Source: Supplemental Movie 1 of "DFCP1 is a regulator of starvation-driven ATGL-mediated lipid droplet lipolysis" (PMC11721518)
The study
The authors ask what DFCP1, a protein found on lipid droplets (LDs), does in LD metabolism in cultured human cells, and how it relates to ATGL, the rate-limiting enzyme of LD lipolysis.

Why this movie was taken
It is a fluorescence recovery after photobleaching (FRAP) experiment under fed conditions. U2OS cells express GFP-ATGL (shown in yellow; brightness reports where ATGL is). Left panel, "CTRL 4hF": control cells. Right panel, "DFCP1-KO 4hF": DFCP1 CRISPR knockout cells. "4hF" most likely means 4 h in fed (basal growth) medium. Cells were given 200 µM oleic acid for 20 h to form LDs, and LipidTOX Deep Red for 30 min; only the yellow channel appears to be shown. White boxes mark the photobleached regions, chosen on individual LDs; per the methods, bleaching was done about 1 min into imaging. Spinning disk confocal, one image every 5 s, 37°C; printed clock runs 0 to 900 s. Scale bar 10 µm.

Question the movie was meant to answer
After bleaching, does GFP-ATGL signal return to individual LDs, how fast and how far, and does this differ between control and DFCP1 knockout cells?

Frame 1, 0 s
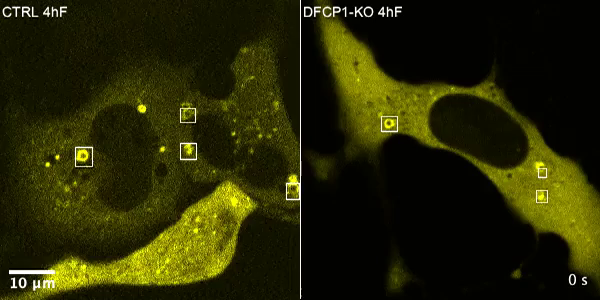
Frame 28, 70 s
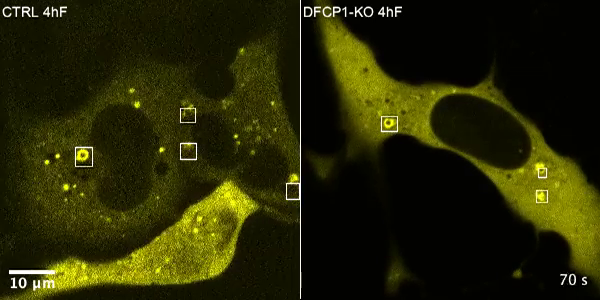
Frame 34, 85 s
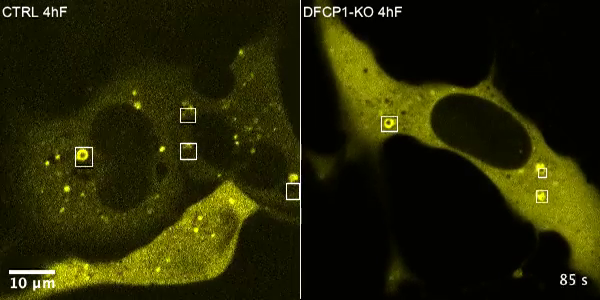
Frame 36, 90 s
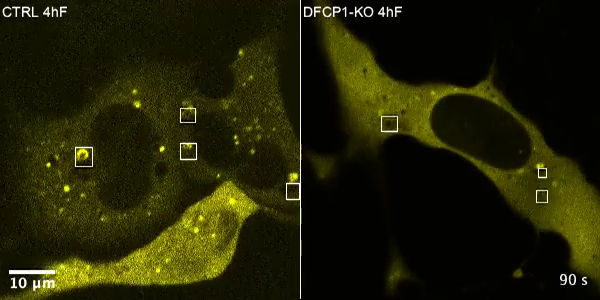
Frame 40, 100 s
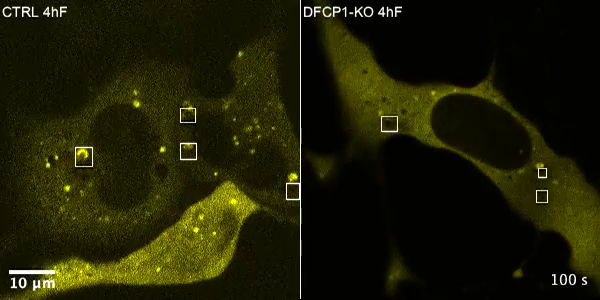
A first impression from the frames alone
An ATGL spot travels with the knockout nucleus and stands out more after the cytoplasm is bleached. Seen: one small GFP-ATGL spot lies within the otherwise dark nucleus in every sampled close-up. The nucleus drifts roughly 1.5 to 2 µm toward the lower arm, and the spot keeps nearly the same place relative to its end. The spot is faint at 0 to 85 s and clearer from about 180 s, although soluble ATGL has fallen. Established: other work reports nuclear lipid droplets in oleate-treated U2OS cells. Inference: co-movement suggests a droplet in the nucleus, in an infolding of the envelope, or attached to it. A gain in ATGL while soluble lipase is partly dark would be unexpected, but a small focus change could produce it. The spot is outside all boxes, so its coat was probably spared by direct bleaching. Only one nucleus shows it.

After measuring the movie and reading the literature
Fat-lipase spot riding with the cell nucleus
In one knockout cell, a tiny spot of a fat-digesting enzyme lies within the outline of the nucleus and moves with it, but whether it is inside the nucleus, whether it is a fat droplet and why its brightness changes are all untested.

Two decisive tests are missing: there is no z-stack or envelope marker, and the spot itself was never bleached. A third came out against the droplet idea: in both published panels where the spot can be seen, no LipidTOX is visible at its position. The claim is therefore narrow: one ATGL-bearing body, in one knockout cell, held by the nucleus.

That much is well shown. The nucleus slides about 8 px (1.8 um) toward the lower arm, and the spot moves the same distance. It follows the centroid (r=0.99) and still follows the tip after detrending (r=0.82), staying about 2 um inside the edge. A free droplet passing over the nucleus is unlikely.

The bleach adds a test the first reader did not use. Cytosolic GFP-ATGL halved, yet the spot's own signal did not change over the next minute (299 to 304). An infolding holding only soluble enzyme should have dimmed. Of five usable spots in other movies, four kept at least 92% and one lost 20%.

The brightening is real in the display movie but unsteady. It rose by a third, returned to baseline at 250-330 s, doubled near 350 s, dipped twice and then stayed high. This looks more like depth movement than loading, and the profile is slightly narrower when bright. But edge sharpness and nuclear area did not follow it, and one of five spots elsewhere also rose. Loading remains possible.

It is not special to the knockout. Bodies within nuclear outlines are clear in four of eight nuclear crops from the other movies, including control and rescued cells. Their co-movement is weak in Movie 4 and untested in Movies 2 and 3. Figure 4D shows faint LipidTOX at the Movie 4 spot, and Figure 4B shows LipidTOX at nuclear-outline spots. So some such bodies contain lipid; that cannot be carried over to this one.

The source text read does not discuss this, though Supplemental Figure 4B shows the spot. The nearest paper opened reports nuclear droplets in oleate-fed U2OS, some on nucleoplasmic reticulum; worm ATGL-1 is known at the nuclear envelope, and a review cites nucleoplasmic PNPLA2 in U2OS. What is left as new is small: live footage of a nucleus-held ATGL body that keeps its signal for about a minute while the soluble pool halves. A z-stack with lamin and lipid markers, and a bleach of the spot itself, would decide it.

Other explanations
Position (rivals share 0.9 held by the nucleus):
(a) Cytosolic body on the envelope or in an infolding: fits co-movement; not excluded by one plane. About 0.6. The background rises slightly toward the spot (12.0 to about 14 before bleach, 8.6 to about 10 late), which fits envelope haze or blur from the edge.
(b) Body truly inside the nucleus: known for droplets in oleate-fed U2OS; untested here. About 0.3.
(c) Chance overlap with a free body: against, it follows the nucleus for 900 s. About 0.08. Hot pixel or compression: about 0.02.
Composition:
(d) ATGL cluster or nuclear body without lipid: fits missing LipidTOX. About 0.5, equal to the droplet reading.
(e) Infolding holding only soluble cytosolic ATGL: should have halved at bleach and did not. Under 0.05.
Brightening:
(f) True ATGL gain: doubling is present and sustained late, and 1 of 5 spots elsewhere also rose; against, it returned to baseline at 250-330 s and has no step at bleach. About 0.2. (g) Other or cannot tell: about 0.1.

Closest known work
Nearest opened: PMC7266991 (passages): oleate-treated U2OS form nuclear droplets at the inner nuclear membrane, including PML-negative ones on emerin-positive nucleoplasmic reticulum. Same line and treatment; fixed, and no ATGL hit in the passages.
PMC10086520 (passages): worm ATGL-1 at nuclear envelope and in nucleus, limiting nuclear droplets; different organism.
PMC11723664 (opened): cites the Human Protein Atlas for PNPLA2 in cytosolic droplets and nucleoplasm, U2OS included.
PMC11077042 (passages): Caco2 nuclear droplets; authors could not track precursors live.
Abstracts only: PMC3849021, confocal cannot exclude cytoplasmic droplets trapped in invaginations; PMC10133345, both kinds seen in human liver.
Left as possibly new: only live footage of one nucleus-held GFP-ATGL body keeping its signal for about a minute after soluble ATGL halved.

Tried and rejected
First nuclear segmentation leaked after bleach, replaced by radial edge fit. Unbleached cytoplasmic droplets as matched controls: tracks merged and jumped, so no usable control. High-frequency texture as a focus measure: computed, but the correlation was cut from the printout, so not used. Dark-hole contrast in the cytoplasm rose slowly by about 20% over the movie, so a slow focus drift is possible but does not explain the bursts (plot). Raw brightness-nuclear area r=-0.62 is a shared trend that became 0.20 after detrending. Green versus luma: the doubling remains. Movie 2 control ring trace jumped to a neighbour and was discarded; Movie 3 body looks saturated, not measured, so excluded. Knockout specificity: rejected, bodies also seen in control and rescue nuclei. Bleach retention elsewhere: 4 of 5 usable spots kept at least 92% of signal; one fell 20% (335 to 269).

